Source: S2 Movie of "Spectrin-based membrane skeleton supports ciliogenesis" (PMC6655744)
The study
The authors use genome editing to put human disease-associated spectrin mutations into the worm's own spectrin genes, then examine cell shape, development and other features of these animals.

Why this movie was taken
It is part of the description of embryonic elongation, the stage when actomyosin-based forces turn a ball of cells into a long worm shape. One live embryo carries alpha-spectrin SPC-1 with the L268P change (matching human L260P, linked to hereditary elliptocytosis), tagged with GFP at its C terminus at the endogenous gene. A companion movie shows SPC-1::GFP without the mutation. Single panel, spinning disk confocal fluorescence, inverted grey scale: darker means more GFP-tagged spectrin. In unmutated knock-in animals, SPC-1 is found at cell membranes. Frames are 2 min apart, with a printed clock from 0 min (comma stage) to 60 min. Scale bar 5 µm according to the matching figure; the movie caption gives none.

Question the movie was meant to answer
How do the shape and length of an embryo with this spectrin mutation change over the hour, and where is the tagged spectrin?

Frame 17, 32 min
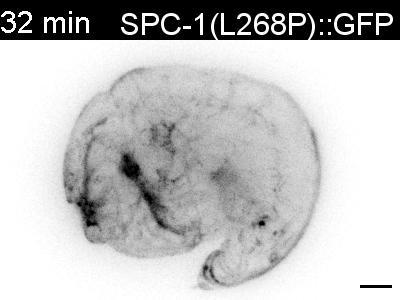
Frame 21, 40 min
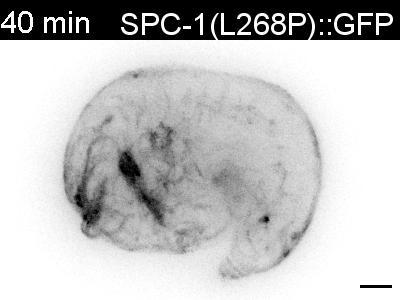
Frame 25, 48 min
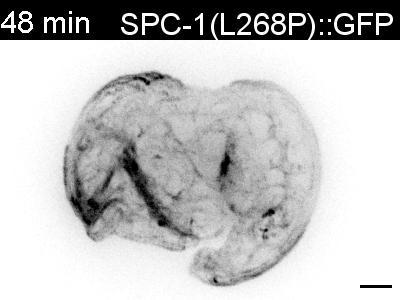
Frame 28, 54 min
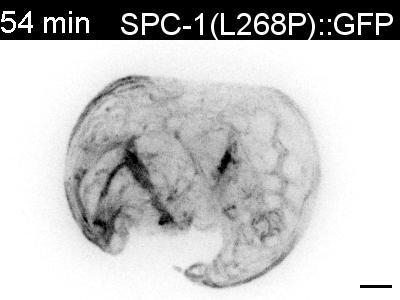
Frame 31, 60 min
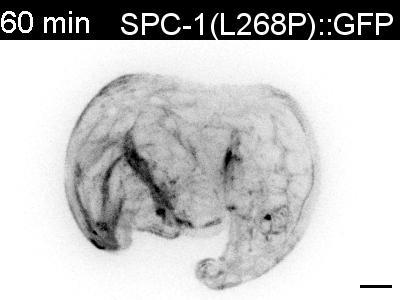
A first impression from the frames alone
The head stretches while the tail does not advance. Seen: the nose focus moves ventrally and away from the dorsal end of the nerve ring candidate. By eye the gap is about 9-10 µm up to 40 min and about 16 µm at 60 min, and the joining strand becomes a long arch. The notes judge elongation almost wholly from the tail tip. Inference: head morphogenesis, with dendrites stretching, may go on when trunk elongation stalls, so the spectrin defect could be regional. Alternatively, rolling at 48 min exposed a strand that had been foreshortened. Continued separation after 48 min, in a similar-looking plane, is hard to explain by that single roll, though nose flexing could add to it.

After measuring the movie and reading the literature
Nose curls under; head stretch not shown
In one worm embryo with a disease-type spectrin mutation the nose moves about 3 µm away from the back of the nerve ring in the last 20 minutes while coming closer to its front, which fits the head curling under with some ordinary lengthening rather than a head spared by the mutation.

The test that matters most came out against the finding, and against my own first reading. I had said that unmutated embryos show a similar increase. Re-measured with consistent landmarks on shuffled tiles, they do not: the nose-to-dorsal-ring gap rises 2.55 µm per 20 min in the mutant (1 of 1 movie), but only 0.76 µm in S1, close to reading error, and -0.26 in S3. S4 shows no net rise.

The mutant observation itself is partly right. The nose apex moves from 12.4 to about 15.7 µm from the dorsal end of the dense band between 40 and 60 min. The first reader's 9-10 µm start arises if the middle of the nose mass is used. The gap is unsteady: 14.4, 12.4, 14.8 and 13.6 µm at 46-52 min. The reader had named rising and falling with bends as a refuting pattern.

Does this mean a longer head? Mostly not shown. While the dorsal gap grows, the nose comes nearer the ventral node (10.9 to 9.8 µm, 40 to 60 min) and the angle at the dorsal end closes from 52 to 38 degrees after 48 min. That is the signature of ventral flexion. The distance to the middle of the band rises by less than half as much per minute. Some lengthening remains possible, since the traced strand grows from 13.4 to 16.4 µm after the change of view at 48 min. Lengthening would be ordinary: dendrites attached at the nose are stretched during elongation, and S3 shows a larger midpoint increase than the mutant, 2.26 against 1.19 µm per 20 min. S1 does not show it clearly, and its ventral landmark is unreliable.

The idea that the head is spared is not supported. From 48 min the mutant's nose-to-midpoint distance (10.2-11.8 µm) is below every S3 value and most S1 values. Viewing angles differ, so I do not claim a short head. The tail shows no net projected advance after 36 min, but it leaves focus at 40 and 44 min and trunk length was not measured. Loss of another spectrin shrinks the head as well.

The source paper prints this embryo in Fig 1F and measures overall length, not the head. Regional elongation in normal embryos is published. Seen: a changing head pose in one embryo. Untested: its cause, its 3D length and any link to the mutation. Z-stack arc lengths in matched mutant and unmutated embryos would decide.

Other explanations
(a) Mainly true axial stretching of the head, flexion minor: about 0.25. For: midpoint +1.19 per 20 min and strand path 13.4 -> 16.4 µm after 48 min; rise already at 28 and 46 min, before the roll. Against: ventral distance falls, gap reverses between frames, midpoint 10.2-11.8 after 48 min hardly exceeds 9.9-11.4 at 36-46.
(b) Head spared while trunk stalls: about 0.05. For: no net tail advance after 36 min; shorter mutant embryos. Against: late mutant nose-to-midpoint distance (10.2-11.8 µm from 48 min) is below all S3 values from 48 min (13.9-14.9) and below most of S1 (11.7-14.2), and the S3 slope is larger; sma-1 spectrin mutants have small heads. Viewing angles differ, so this is not proof of a short head either.
(c) Purely a reader's landmark or display effect, nothing moved: about 0.05. For: mass-centre to tip switch explains 2-3 µm of the claimed 6.5. Against: the nose visibly shifts and two readings agree on about +3.3 µm.

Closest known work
Nearest: PMC6400498 (opened): amphid dendrite tips reach the nose, then cell bodies move posteriorly as the embryo elongates, stretching dendrites. Same: stage, region, lengthening. Differs: the passages read concern no spectrin mutant. 
PMC4764590 (opened): regions of normal embryos elongate at markedly different rates, in untwisted 3D from late 1.5-fold. Same: regional elongation. Differs: unmutated, seam nuclei.
PMC6007932 (opened): sma-1 spectrin mutants at L4, URX cell body to nose 69-78 µm against 112 in wild type. Same: spectrin and nose-to-neuron distance; differs: other gene and stage, head small rather than spared.
What is left as new: only the flexed head pose of one L268P embryo, cause untested.

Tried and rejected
Automatic nose/ring tracking: misses part of the band in several frames (e.g. 10, 14, 28); support only. Automatic dorsal notch depth: returned 0.0 even where a notch is visible; discarded. First control comparison: inconsistent landmarks; replaced by the shuffled second reading, which went against it. Not possible here: 3D arc lengths, independent second reader, matched spc-1 mutant embryos.

